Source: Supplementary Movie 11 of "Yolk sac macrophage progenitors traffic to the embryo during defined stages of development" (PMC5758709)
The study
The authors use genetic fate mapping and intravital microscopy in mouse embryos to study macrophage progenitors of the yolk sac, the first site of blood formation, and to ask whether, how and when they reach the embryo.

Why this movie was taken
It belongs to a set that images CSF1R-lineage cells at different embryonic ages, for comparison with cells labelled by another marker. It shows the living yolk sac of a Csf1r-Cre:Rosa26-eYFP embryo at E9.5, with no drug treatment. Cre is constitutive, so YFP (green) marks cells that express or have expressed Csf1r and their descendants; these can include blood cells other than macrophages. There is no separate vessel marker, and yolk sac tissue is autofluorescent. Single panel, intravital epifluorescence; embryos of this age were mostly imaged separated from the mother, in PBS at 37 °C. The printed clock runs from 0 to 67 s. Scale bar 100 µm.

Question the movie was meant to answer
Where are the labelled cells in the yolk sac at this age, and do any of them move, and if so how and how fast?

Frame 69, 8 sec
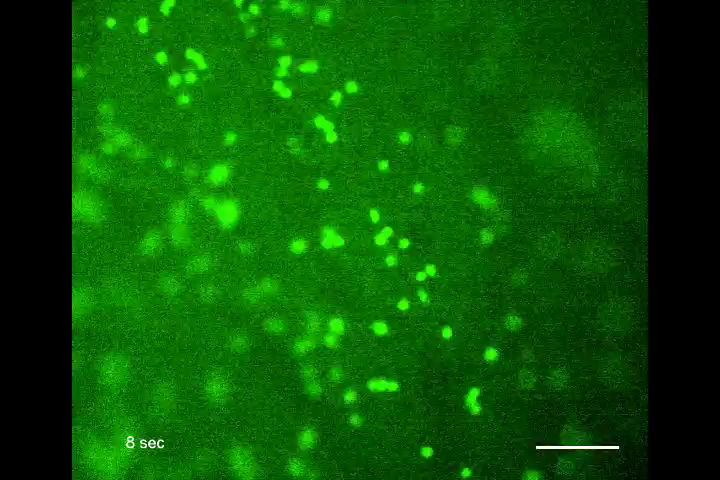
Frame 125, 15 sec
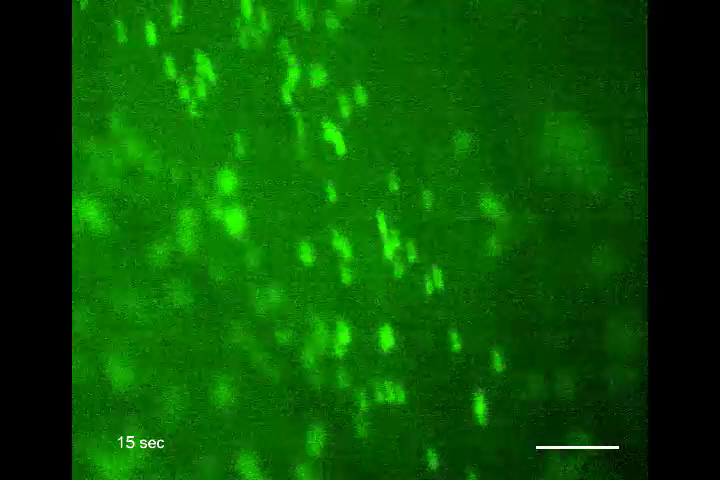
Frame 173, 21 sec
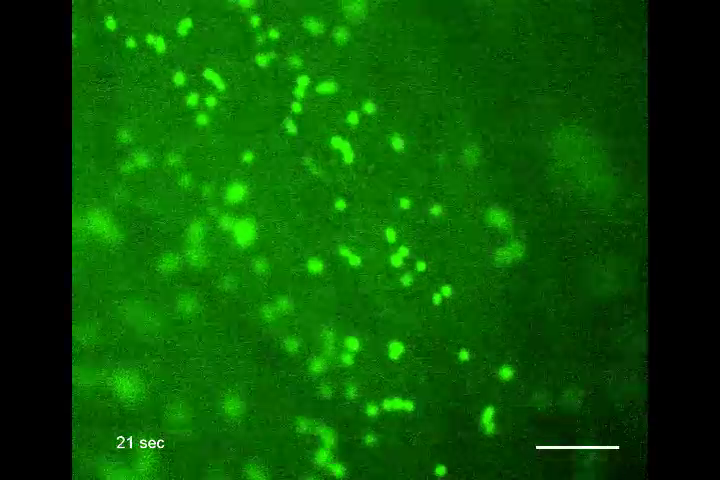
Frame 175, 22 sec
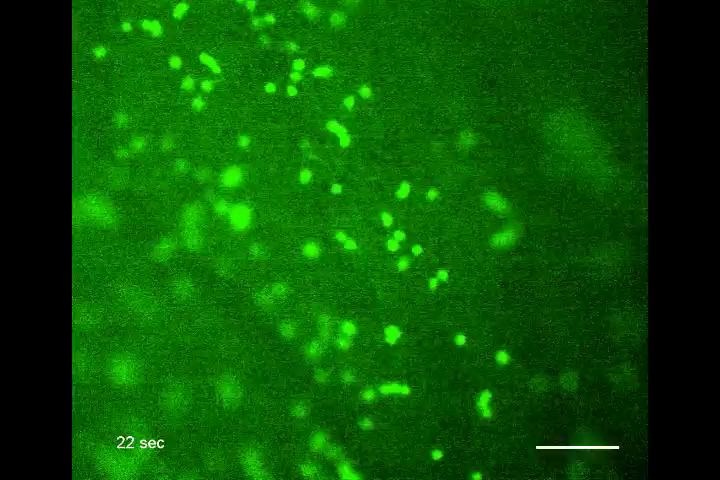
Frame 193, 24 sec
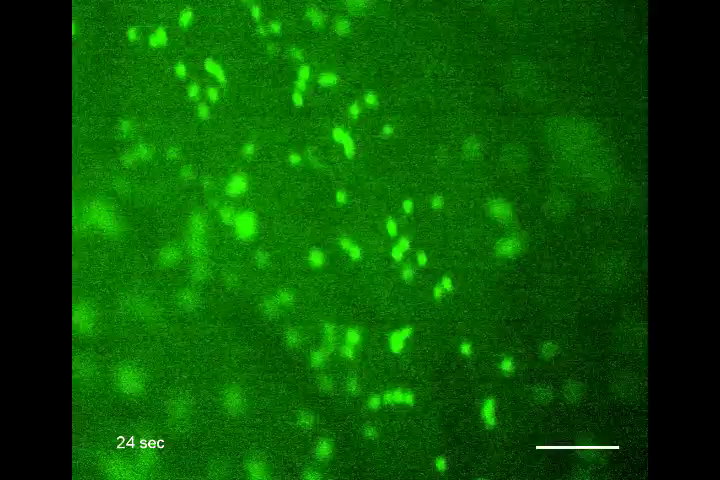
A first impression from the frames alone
Labelled cells are caught for seconds to tens of seconds, then released into flow. Seen: single YFP cells stop against settled cells, hold for about 7 s, about 24 s or a few seconds, then leave slowly (about 5-15 µm/s) and sometimes speed up to tens or about 100 µm/s. Inference: resident and circulating Csf1r-lineage pools exchange within one minute, so many held cells are probably intravascular and only detained. Weak adhesion, a narrow vessel or a slow branch could each explain it. The background asks whether cells move but does not describe reversible arrest.

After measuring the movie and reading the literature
Yolk sac blood cells roll, stop, sometimes leave
In one film of the living E9.5 mouse yolk sac, a handful of labelled blood-lineage cells roll slowly and stop while others stream past, and in two places a cell arrives, is held and one leaves, a behaviour the source paper already describes in related cells.

No vessel marker, plasma dye or adhesion block exists for this film, so the cause of the stops is untested. What can be checked is whether they occur, and they do, less cleanly than the first reader wrote.

The movie has about 157 distinct images 0.43 s apart, with drift that I removed. A settled control cell then stays within a few pixels for the whole minute. I followed six slow or held events. In two, arrival, hold and departure are all on film: the body above the row, which gains a cell at about 13 s and sheds one at about 36 s, and a site beyond the row, where a cell sits from about 28-30 s, a second joins by 42 s and one of the two leaves at 46 s. In both, cells touch, so it is unknown whether the cell that left is the one that arrived.

The other four are weaker. One creeps at about 3 µm/s, speeds up and goes, never fully stopping; one touches a neighbour for about 1 s; the cell at 47-51 s hops 10-20 µm and is held again rather than released; one starts to creep after 35-40 s.

Of four cells seen on the route to the row-end site, two stopped, one was still slowing from 15 to 4 µm/s when the film ended, and one passed. Other labelled cells streak past held ones. Weak, reversible contact with the wall or held cells is the best reading, but a slow flow layer, and replacement of one cell by another, remain possible. The reader's inference that many settled cells are merely detained is not supported; most stay throughout.

The behaviour is largely in the paper. Fig. 5d plots 11 rolling CSF1R+ cells in this very line at E9.5. The text reports transient re-adhesion of CX3CR1+ cells at E10.5, meaning unknown, and in Movie 2 the arrowed cell is held for about 47 s, then leaves. Movie 13 shows two slow rollers without a long hold. Movies 3 and 12 gave no credible case, but the detector missed visible main-movie holds, so this is weak evidence either way.

A fetal intravital guide reports unstimulated rolling and adhesion of neutrophils in older yolk sacs and warns that surgery provokes it. What is left as new is the dwell time at E9.5 in this lineage and one repeatedly used stopping place, from a handful of cells in one field: a new case of a known kind, of modest interest.

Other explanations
1. Slow side branch, wall-flow layer or junction stagnation point without adhesion: about 20%. For: a shared route and stopping place. Against: cells halt to about the noise floor while neighbours stream past, though perhaps at another depth.
2. Lumen narrower than the cell, or plugging: about 5%. For: more than one cell stops at one site. Against: one cell passed without stopping, cells remain round, traffic continues.
3. Replacement, so that an apparent hold is several cells in turn: about 10%, and higher for the body at 13-36 s, which passing cells touch (frames 149-153, 196, 257). At the row-end site which of two cells left is unknown.
4. Drift, shake or repeated frames: excluded as the cause of the main events because a settled neighbour does not make these movements; dwell times are good only to about 0.5-1 s.
5. Handling or weak circulation ex vivo raising adhesion: compatible with the main explanation and not testable here.

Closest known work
Nearest, opened: PMC5758709, the source paper. Same: rolling CSF1R+ cells at E9.5; transient re-adhesion and release of CX3CR1+ cells at E10.5. Left as new: hold durations for this line at E9.5 (2 events, identity uncertain) and one stopping place reached by more than one cell.
Opened: PMC7858264, fetal yolk-sac intravital guide. Same: some rolling and adherent labelled neutrophils without a stimulus; it warns that surgery itself causes mild rolling and adhesion. Different: neutrophils, mainly E13-E18.
Not opened: PMC3713423 (Sperandio 2013, yolk sac vessels; unavailable, a check, title only) and PMC5078115 (abstract only).

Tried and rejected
Automatic hold detector at matched cadence on four movies: 5 candidates in main, 3 in Movie 13, 3 in Movie 3, 17 in Movie 12. Not used as a rate and it does not show enrichment at E9.5: the Movie 3 candidates I viewed were an out-of-focus cell and an image-edge artefact, one Movie 3 candidate was not viewed; many Movie 12 detections share start and duration, as a registration jump would give; visible main-movie holds were missed. Its first version printed nothing. It was not run on Movie 2.
Counting transient cells near held cells gave 50 and 24 frames against 4 in a control patch; the first count includes the slow cells themselves, so I rely on streaks seen in the montages.
Guided tracking first jumped to other cells for the released cell and the first row-end cell; redone from corrected seeds. Even then detections of the first row-end cell are missing between frames 217 and 317, and of the second between 296 and 317, so those holds rest on the kymograph and montages.

